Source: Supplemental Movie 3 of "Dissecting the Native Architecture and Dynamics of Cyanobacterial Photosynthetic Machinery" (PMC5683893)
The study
The authors examine how photosynthetic complexes are arranged and move in the thylakoid membranes of the rod-shaped cyanobacterium Synechococcus elongatus PCC 7942. They use atomic force microscopy on isolated membranes, and live fluorescence imaging of strains in which one complex at a time (PSI, PSII, cytochrome b6f or ATP synthase) carries eGFP.

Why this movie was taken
It is one of a set of time-lapses, one per tagged strain, made after intense red light (633-nm laser, 1.5 min). Here the beta subunit of ATP synthase (AtpB) is fused to eGFP at its native gene locus. Green is eGFP, so tagged ATP synthase; red is chlorophyll fluorescence, which marks the thylakoid membranes; yellow or orange is overlap. It is a single merged confocal view of live cells immobilised on agar (optical section about 2 µm), recorded for 12 min after the red light. No clock or scale bar is visible in the frames supplied.

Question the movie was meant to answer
How are ATP synthase and chlorophyll fluorescence distributed in the cells after red light, and does either distribution change over time?

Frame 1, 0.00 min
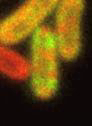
These rod-shaped Synechococcus cells carry their photosynthetic machinery in thylakoid membranes, layered beneath the cell envelope around a central cytoplasm. Phycobilisomes and chlorophyll harvest light; electron flow from PSII through cytochrome b6f to PSI loads the thylakoid lumen with protons, and ATP synthase lets them back out to make ATP. AtpB belongs to its catalytic F1 head, which projects into the cytoplasm, so AtpB-eGFP reports where the enzyme sits. At room temperature chlorophyll fluorescence comes mainly from PSII, so it is not a uniform membrane stain. Light at 633 nm is absorbed largely by phycobilisomes, and earlier work found that intense red light mobilises PSII in this species. The experiment asks whether ATP synthase also redistributes.

Just after the light, ATP synthase is unevenly distributed in the central cell: AtpB-eGFP is concentrated in patches near both ends, while chlorophyll dominates between them and at the lower pole. Two neighbouring rods show the signals more evenly mixed. A fourth cell has chlorophyll but almost no detectable eGFP; it may be untagged or have lost its eGFP signal. Without a pre-illumination frame, the patches cannot be credited to red light, and a 2-µm section blends several membrane layers.

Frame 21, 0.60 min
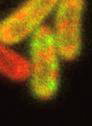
ATP synthase is already rearranging in the central cell over these 36 seconds, although its broad layout of two enriched ends holds. AtpB-eGFP strengthens by about a tenth along the upper flank opposite the shoulder patch, and a new enriched spot appears at mid-flank. Near the lower end, what began as a band across the cell loses about a tenth of its signal on one flank and stays strong on the other. Each change exceeds the frame-to-frame noise. The shift is too fast for new enzyme to be made, so existing complexes probably moved within the membrane, or membrane layers shifted through the optical section.

Chlorophyll fluorescence also starts to change. It rises by about 3-4% near the pole of the chlorophyll-only cell and near the visible pole of one mixed neighbour, too little so far to interpret alone. The neighbours' AtpB-eGFP stays largely mixed with chlorophyll, and the chlorophyll-only cell gains no detectable eGFP, so there is no sign of recovering tag fluorescence.

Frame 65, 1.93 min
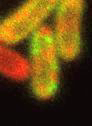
ATP synthase is slowly rearranging within the central cell, continuing the change begun in the first 36 seconds. Near the upper end, the loosely joined band of AtpB-eGFP at 0.60 min becomes an elongated strip along one flank and a separate patch toward the other side. The strip builds until about 1 min and then holds, so it is more than flicker. The lower band has contracted into a compact patch on one flank, slightly nearer the pole.

A minute or so is too short for new AtpB-eGFP to be made, matured and assembled, so existing enzyme probably shifted along the membrane, or membrane layers moved into or out of the section. A simple roll of the whole cell fits less well, because its outline and the mid-flank patch largely hold their positions.

The upper tip now looks chlorophyll-rich mainly because it loses AtpB-eGFP, by about an eighth, while its chlorophyll rises only about 2%. Small chlorophyll gains also continue at the visible poles of the other cells. The shift of ATP synthase spans a fraction of a cell width: local reshaping, not cell-wide mixing. Without an unilluminated control, it cannot be attributed to red light.

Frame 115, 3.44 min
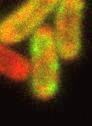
ATP synthase in the central cell keeps its overall layout while the shoulder patch near the upper end weakens. The AtpB-eGFP strip along the opposite flank persists unchanged, but the shoulder patch loses about an eighth of its signal and, by 3.44 min, grades into the strip. Chlorophyll rises there as AtpB-eGFP falls, so the two signals exchange places locally. Enzyme may have spread, or membrane layers may have shifted through the section. Bleaching alone fits less well, since the patches at mid-flank and near the lower end stay prominent.

Those persistent patches are informative. Unassembled proteins diffuse fast in cyanobacterial thylakoids, fast enough to even out over a cell this size within minutes, whereas photobleaching recovery of large complexes, including ATP synthase, is very slow (PMC7823997). Crowding or binding to neighbours therefore probably retains the enzyme. Patchiness need not make ATP supply patchy, because ATP diffuses quickly through the cytoplasm.

Chlorophyll fluorescence keeps rising near the pole of the chlorophyll-only cell, where no eGFP complicates the reading, and has risen slightly further at the central cell's upper tip. The mixed neighbours change little.

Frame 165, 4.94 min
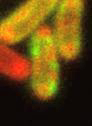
ATP synthase in the central cell stays concentrated in the same few membrane regions for another 90 seconds. The AtpB-eGFP strip along the upper flank strengthens slightly and stands out more clearly by about 4.4 min, while the opposite shoulder patch partly recovers, remaining weaker than at the start. Partial return to the same place suits retained sites better than steady mixing, although small movements of membrane layers through the section could do the same. The mid-flank patch weakens a little, and the lower-end patch is at full strength.

One mixed neighbour begins to change too: AtpB-eGFP falls in its interior and rises slightly along its outer edge. Earlier electron microscopy with antibody labelling placed ATP synthase mainly in the outer thylakoid layer of this species (PMC4756276), so such an edge-rich pattern is plausible.

Chlorophyll fluorescence climbs further near the poles of the chlorophyll-only cell and both mixed neighbours. Such partial segregation might reflect competition for cytoplasmic membrane surface: phycobilisomes cover PSII there, and the bulky F1 heads need room too. This is a guess, since phycobilisomes are not imaged.

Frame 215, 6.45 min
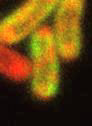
ATP synthase stays concentrated along the upper flank of the central cell, while its mid-flank and lower-end patches weaken. The mid-flank patch, already weaker at 4.94 min, loses contrast gradually and by 6.45 min is only a faint, diffuse zone of AtpB-eGFP along the edge. The lower-end patch drops by about a tenth near 5.5 min and remains visible but dimmer. The upper-flank strip holds, so uniform bleaching does not explain these losses; enzyme probably spread into nearby membrane, or those membrane layers left the section.

In one mixed neighbour, AtpB-eGFP continues to fall in the interior and rise along the outer edge near its visible pole, making that cell less evenly mixed than at the start.

Chlorophyll fluorescence rises most clearly at the poles in this interval: by about 3-4% near the poles of the central and chlorophyll-only cells and by about 4% at one neighbour's pole, with only small changes in the rods' middles. The gain in the eGFP-free cell shows that it is a real chlorophyll change. PSII or its phycobilisomes may be gathering there, or its fluorescence yield may be rising locally; the movie cannot tell which.

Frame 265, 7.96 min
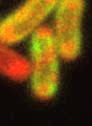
ATP synthase holds its strip along the upper flank of the central cell, while its lower-end patch weakens further and its mid-flank patch stays faint. Lower-end AtpB-eGFP falls by another twentieth as chlorophyll rises beside it; at mid-flank the earlier loss has stopped but not reversed. The opposite shoulder patch dips near 7.4 min and comes back, so it fluctuates around a retained site, whereas the lower patch is slowly declining. Existing enzyme or its membrane probably moved locally, or shifted through the section.

In plant chloroplasts, tight grana stacking excludes the bulky F1 head and so segregates ATP synthase. Cyanobacteria lack grana, so crowding or local membrane architecture is a likelier restraint here, though untested.

The mixed neighbours now differ visibly from their starting state. One keeps gaining AtpB-eGFP along its outer edge, and the other brightens modestly along its length. Polar chlorophyll rises only slightly in this interval and is levelling off, leaving the visible poles richer in chlorophyll than at the start. The neighbour whose pole is well below the display ceiling also levels off, so clipping is not the whole explanation.

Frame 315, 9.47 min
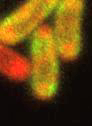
ATP synthase loses contrast near the upper end of the central cell, its clearest change for several minutes. From about 8.2 min the upper-flank strip dims by roughly a twentieth and becomes paler, and the opposite shoulder patch loses about a tenth and blends into its surroundings by 9.47 min. The lower-end patch instead dips near 8.6 min and regains a little by about 9.2 min, remaining weaker than in the first five minutes. Uniform bleaching would not produce these differing courses; local movement of enzyme or membrane could, as could a slight tilt of the cell through the section. At mid-flank, AtpB-eGFP persists only as a faint strip along the edge.

One mixed neighbour now shows a distinct AtpB-eGFP-rich stretch along its outer edge near the pole. This has grown gradually since about 4 min while the cell's interior lost signal, so it is a lasting redistribution rather than a sudden event.

Polar chlorophyll is nearly level in all four cells, so the gain made earlier is being held. Chlorophyll has become more polar while ATP synthase has not gathered at the poles, so the two components are behaving differently.

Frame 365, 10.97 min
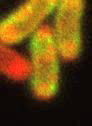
ATP synthase in the central cell shows small shifts in contrast between its two ends without leaving its established sites. Near 10 min the upper-flank AtpB-eGFP patch is somewhat stronger while the lower-end patch has faded; by 10.97 min the upper zone has paled and the lower patch is a little more distinct. Each swing is only a few per cent, close to the noise. If real, the opposite timing could come from a slight tilt of the cell through the optical section. Enzyme shuttling between the ends is unlikely, since diffusion of a large complex along a crowded membrane over that distance should take far longer than a minute.

The clearest change is at the opposite shoulder: its patch, blended at 9.47 min, regains about a tenth of its signal, again supporting a retained site. The mid-flank strip persists but stays faint.

The neighbours' AtpB-eGFP-rich edges and depleted interiors hold without further trend. Chlorophyll also keeps its stronger polar signal with little further rise. Nearly 11 minutes after the red light, the changes made earlier have therefore lasted, and little new is being added.

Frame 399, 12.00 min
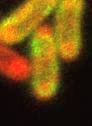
ATP synthase ends the movie concentrated at its established upper-flank site in the central cell, while its lower-end patch reaches its weakest. Upper-flank AtpB-eGFP strengthens again after about 11.4 min by a few per cent; the lower patch fades after 10.97 min and does not recover. The shoulder patch changes little. This loosely repeats the opposite timing of the two ends, so slight tilt remains possible, as do local movement of enzyme or membrane and detection noise.

Over 12 minutes the ends of the movie differ. In the central cell, the upper flank has gained about a sixth in AtpB-eGFP, while the shoulder and lower-end patches have each lost about as much; the whole cell lost only about 6%, so most of this is rearrangement. One neighbour has become edge-rich in AtpB-eGFP. Chlorophyll has risen by roughly 12-18% near the visible poles, including the eGFP-free cell's, with little change in whole-cell signal.

ATP synthase thus shifts locally without collecting at the poles, while chlorophyll becomes more polar. Earlier work found that intense red light makes about half of PSII mobile in this species (PMC4756276), which would fit, but without pre-light or unilluminated cells the cause is unproven.

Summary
Photosynthetic electron transport loads the thylakoid lumen with protons, and ATP synthase uses their return to make ATP. AtpB-eGFP shows that this enzyme is unevenly spread in the central cell: at 0.00 min it is concentrated at one upper shoulder and in a band near the lower end. It rearranges mainly in the first two minutes. The opposite upper flank strengthens within about 1 min and stays the main upper site, ending about 17% above its start, and the lower band contracts to a patch on one flank. After about 2 min the layout largely persists, but not every site is equally retained: the shoulder patch fades and partly returns, while the mid-flank patch weakens after about 5 min and the lower patch after about 5.5 min, without full recovery.

Chlorophyll fluorescence becomes more polar. It rises by about 12-18% near the visible poles of all four cells, mostly in the first 7-8 min, while whole-cell chlorophyll changes by only about 2-6%. One mixed neighbour also changes: AtpB-eGFP falls by about a fifth in its interior and rises along its outer edge from about 4 min.

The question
The movie answers partly. ATP synthase is patchy in the central cell and more evenly mixed with chlorophyll in its two neighbours (0.00 min). It changes locally in the central cell and in one neighbour, but does not even out or gather at the poles by 12.00 min. Chlorophyll overlaps with it only partly and becomes more polar. The two signals can be read separately: at the central cell's upper tip, AtpB-eGFP falls by about 22% and chlorophyll rises by about 12%; at the other poles chlorophyll rises with little eGFP change. With few cells, a thick section, display-scaled brightness and no pre-light or unilluminated control, the movie cannot show that red light caused either pattern or change.

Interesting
1. The chlorophyll-only cell goes from a rim with a dim centre (0.00 min) to a bright subpolar region (6.45-12.00 min). With no detectable eGFP, this is not a colour-mixing effect, and similar polar gains in the three tagged cells make tilt of one cell a poor explanation. A focus shift should have raised eGFP at the poles too, and it did not consistently do so. A companion movie from the same study shows similar polar gains, whereas two others, whose treatment I could not establish, do not. Intense red light is reported to make about 50-60% of PSII mobile and to cause its long-range reorganisation in this species (PMC4756276), so PSII may be moving; phycobilisome movement or a local rise in fluorescence yield remain possible. I am confident of the change, unsure of its cause. Lifetime imaging and unilluminated controls would test this.

2. One neighbour becomes more segregated, with AtpB-eGFP along its outer edge and chlorophyll toward the visible pole. Earlier electron microscopy placed ATP synthase and PSI mainly in the outer thylakoid layer (PMC4756276), which would suit an edge-rich pattern. Crowding by phycobilisomes could also separate the complexes. Confidence is moderate for the change and low for the cause; a phycobilisome-deficient strain would test it.

3. The central cell's layout after 2 min is largely retained for ten minutes, which suggests slow mixing of ATP synthase. This agrees with slow photobleaching recovery reported for large thylakoid complexes, including ATP synthase (PMC7823997). Confidence is moderate for persistence, low for its mechanism. Single-molecule tracking would measure mobility, and correlative electron tomography would reveal any local membrane structure.

